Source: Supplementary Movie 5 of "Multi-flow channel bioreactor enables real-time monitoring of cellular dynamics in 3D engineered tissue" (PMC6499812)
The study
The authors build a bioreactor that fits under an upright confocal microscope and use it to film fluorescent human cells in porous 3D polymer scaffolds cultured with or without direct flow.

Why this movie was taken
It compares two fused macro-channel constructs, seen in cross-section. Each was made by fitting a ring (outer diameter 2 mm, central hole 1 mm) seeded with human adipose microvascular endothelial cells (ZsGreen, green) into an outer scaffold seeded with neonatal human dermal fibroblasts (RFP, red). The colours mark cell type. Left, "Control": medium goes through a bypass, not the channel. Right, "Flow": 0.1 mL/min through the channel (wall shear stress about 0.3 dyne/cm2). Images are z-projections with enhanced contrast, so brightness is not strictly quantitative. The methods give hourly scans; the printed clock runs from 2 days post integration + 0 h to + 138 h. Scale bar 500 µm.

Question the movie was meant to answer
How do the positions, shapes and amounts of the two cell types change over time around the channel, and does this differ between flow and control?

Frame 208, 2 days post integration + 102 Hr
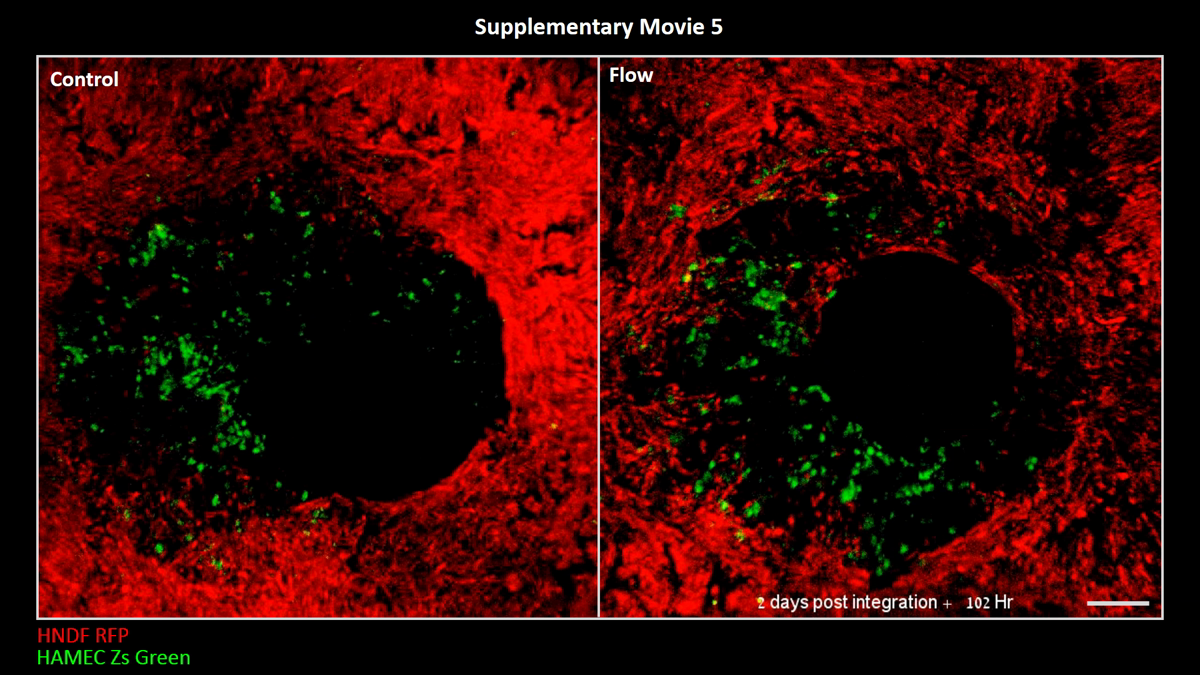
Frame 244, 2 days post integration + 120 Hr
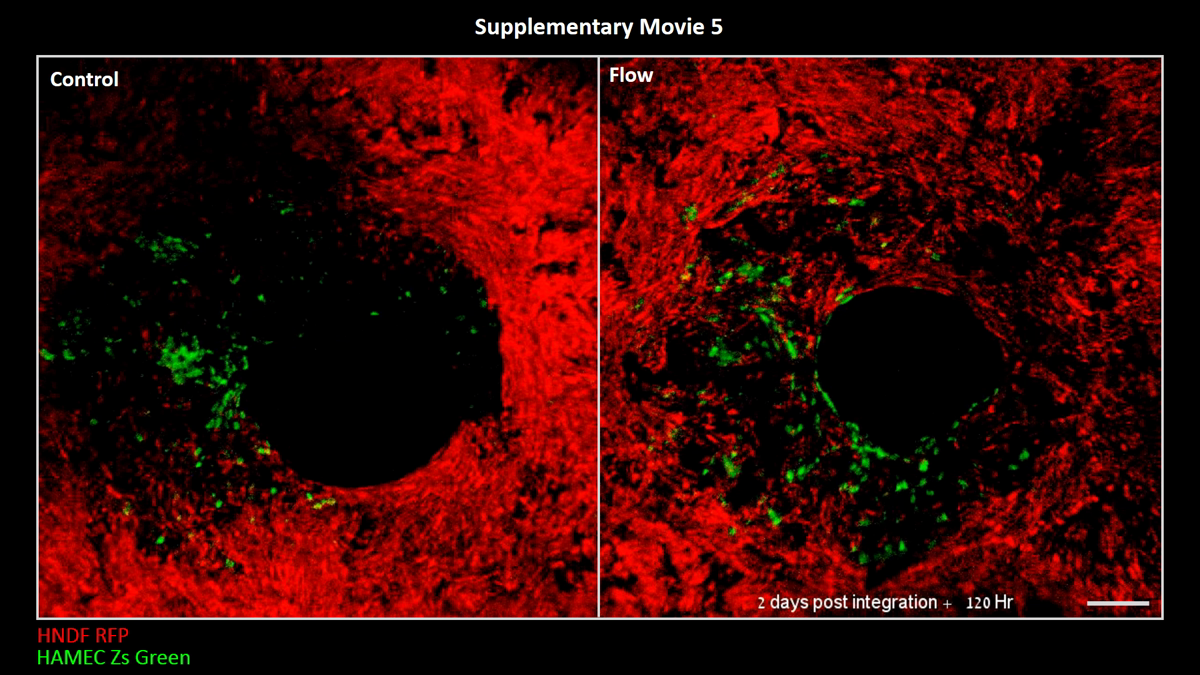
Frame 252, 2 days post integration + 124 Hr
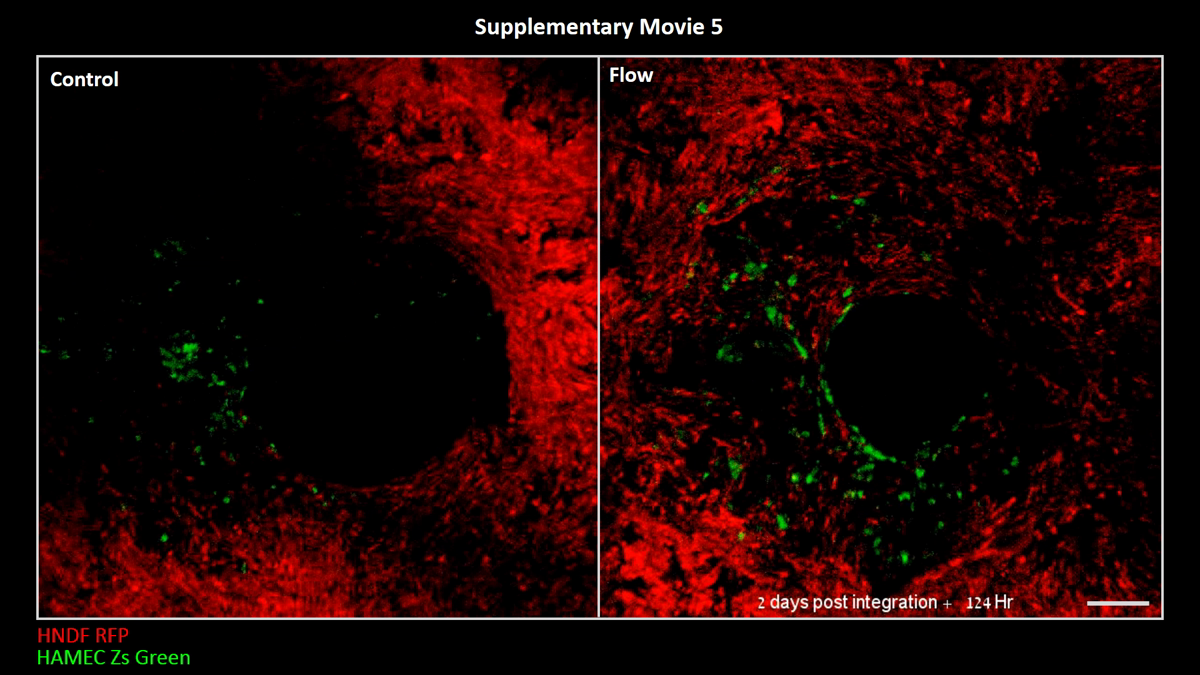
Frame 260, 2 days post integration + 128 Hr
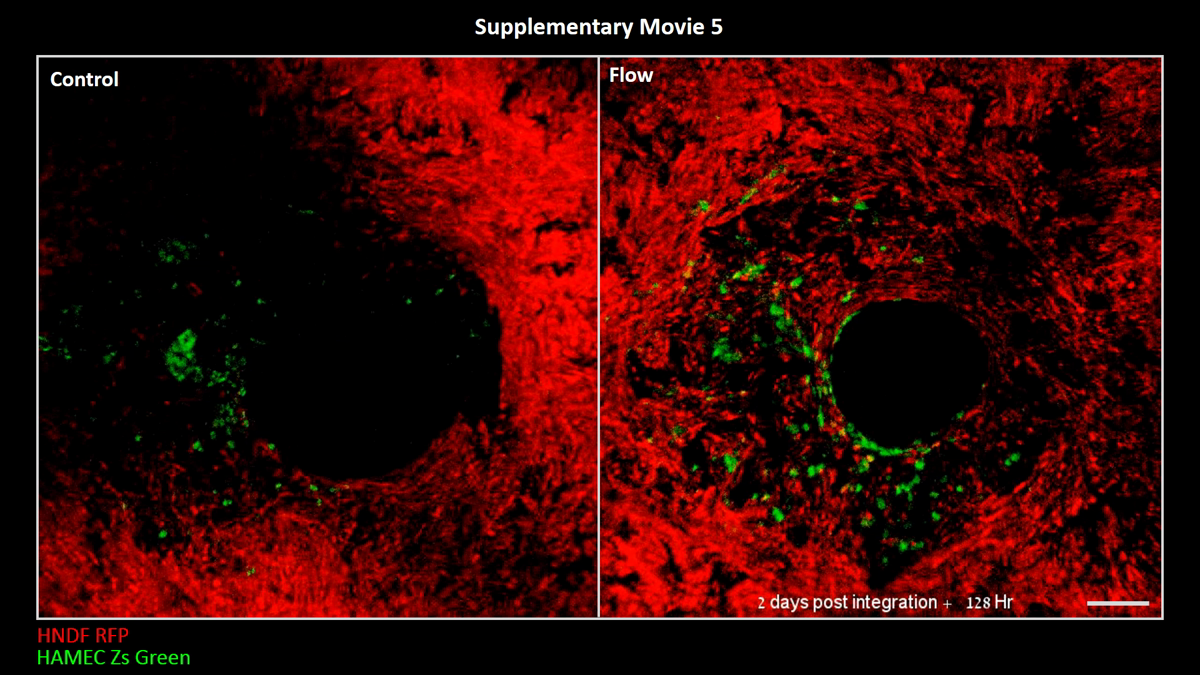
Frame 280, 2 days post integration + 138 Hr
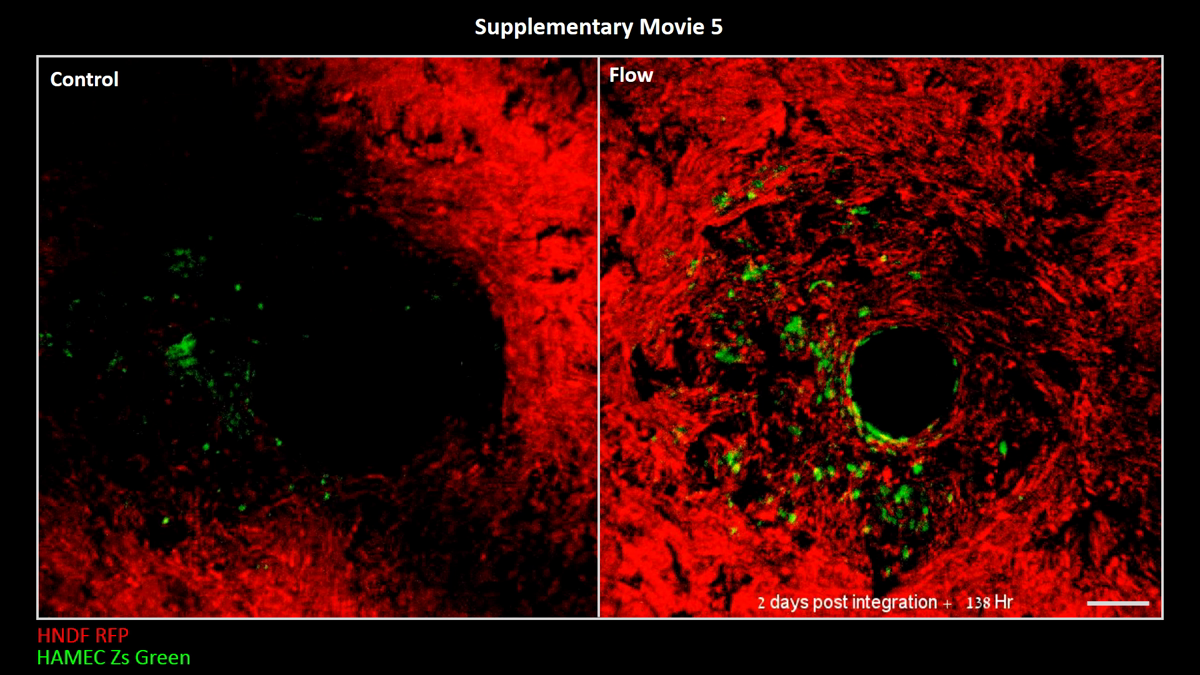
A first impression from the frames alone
Channel closure appears to switch to a faster rate near 128-130 h. Seen: the opening shrinks modestly from 120 to 128 h, then visibly faster through 134 and 138 h, staying smooth and near-round. By eye on the contact sheets, inward speed roughly doubles after about 128 h, then looks similar over the two later intervals. A purely curvature-driven model (established for tissue in pores) predicts smoothly rising speed, so a step would suggest another trigger. Inference: completion of a closed fibroblast hoop, rising shear at constant flow, or the endothelial rim becoming continuous could start it. A speed set by curvature remains possible with so few points.

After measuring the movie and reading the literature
Tissue channel narrows ever faster, without abrupt switch
In the one perfused construct filmed to the end, the hole closes two to three times faster in the last hours than a day earlier, but hourly measurements rule out the abrupt doubling at 128 hours that was described, and cannot decide between a gradual speed-up and a mild second phase.

What cannot be tested comes first: one construct of one reaches this stage, there are no z-stacks, and flow or contraction was never perturbed. Any cause is therefore untested.

Fibroblasts that invade the inner ring of the perfused construct form a smooth rim, and the opening narrows like an iris. The first reader saw this speed up and read a switch at 128-130 h. I measured the opening hourly.

The speeding up is there. Mean radius falls from 98.8 px at 102 h to 76.8 at 128 h and 55.3 at 138 h. Between imaging jumps the rim moves at 0.70, 1.26, 0.95, 1.26, 1.87 and 2.56 px/h. The rise begins before 128 h and does not level off, unlike the claim.

An abrupt doubling at 128 h is excluded. Built into simulated radii it was found in 100 of 100 runs, always more strongly than in the data. A mild second phase is not excluded. The microscope view changed at 109, 116 and 122 h, seen in both panels, with outward steps of the Flow opening. Allowing for these three jumps, one smooth law is preferred at two of three thresholds; allowing for five, smooth and two-phase curvature laws tie; allowing for none, the two-phase curvature law wins, and no smooth simulation of 15 matched it. Its break lies anywhere from 125 to 132 h. The image also dims at 120-126 h and recovers by 129 h.

The reader rightly doubted simple curvature. That law predicts constant area loss, as found in round pores, and fibroblast gaps in collagen also close at a constant area rate. Here area loss reaches about 1,000 px2/h, and simple curvature fits worse than a steeper law in every treatment, although much less so once jumps are allowed for. More cells, contraction or depth drift could add the rest; this is inference.

Of the triggers, fibroblast rim coverage did increase at matched brightness, from 0.50-0.59 at 114-118 h to 0.77-0.83 at 129-130 h. It overlaps with the acceleration, but one coincidence is no cause. Endothelial coverage rises gradually, and shear cannot be separated from radius.

Movie 4, with flow, stops at a larger radius, so replication is missing. The paper describes the border and plots filling of the hole, with no closure rate or breakpoint. The scale bar conflicts with the stated 2.5 mm field.

In sum: an ordinary closing opening, somewhat faster at the end than textbook curvature, in one sample.

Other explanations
(1) Mild second phase on top of curvature growth, k rising about 1.3-1.9 fold at about 125-132 h: about 0.25. For: best raw fit, ties with five offsets. Against: unstable break, extra parameter, weaker evidence than most simulations of it. 
(2) Abrupt doubling at 128-130 h as first described: under 0.03; 0 of 100 simulations of it were as weak as the data. 
(3) Apparent speed-up mainly from imaging: about 0.15, and a likely contributor. For: shared jumps, outward resets only up to 122 h, brightness dip and recovery, z-stack redefined only after medium replacement. Against: the rise continues at stable brightness and for all thresholds. 
(4) Fibroblast hoop completing, as trigger for (1): untested, not excluded. Red rim coverage falls with the dimming (0.59 to 0.41 at 119-121 h), yet at matched brightness it is 0.50-0.59 at 114-118 h and 0.77-0.83 at 129-130 h, so real filling-in did happen around the acceleration. Coincidence in one construct does not show cause. 
(5) Endothelial rim becoming continuous: coverage climbs gradually, 0.22 to 0.52 from 102 to 138 h, with no step and still patchy. 
(6) Rising shear at constant flow: not separable from radius here. 
(7) Tapered channel with focal drift: not excluded; the fine/middle detail ratio stays 0.76-0.81, a weak test on projections.

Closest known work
PMC3350529 (Bidan 2012; opened, passages read): osteoblast tissue closing circular 1 mm pores by curvature-controlled growth, area increase constant to day 14 and then slowing. Same: round hole narrowing concentrically with edge speed tied to curvature. Differs: static, osteoblasts, weeks, no late rise in area loss. 
PMC4799373 (Sakar 2016; opened, passages read): fibroblast microtissue gaps close at a constant area rate, through contraction and then fibronectin scaffolding. Same: fibroblasts closing a gap. Differs: collagen, 24 h, no flow. 
Not opened, search results only: PMC3764044, PMC13404738. Eight searches gave no stepwise closure of a perfused fibroblast-endothelial channel. Left as new: only that area loss rises, rather than staying constant, in one perfused construct.

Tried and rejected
Flood-fill segmentation leaked at 120-128 h; replaced by a closed-path method. Hours before 102 not fitted: incomplete rim. Brightness as covariate: improved the smooth fit without offsets (BIC 6.0 to -1.5) and not with them (-12.2 to -9.6); power law stayed best among the models in that run, which did not include two-phase k/R. My earlier statement that red rim coverage merely follows brightness was too strong and is withdrawn. Control as negative: dark, dim side and shared jumps. First clock crop missed the text, redone. Movies 1-3 not opened: no single macro-channel opening according to their descriptions.

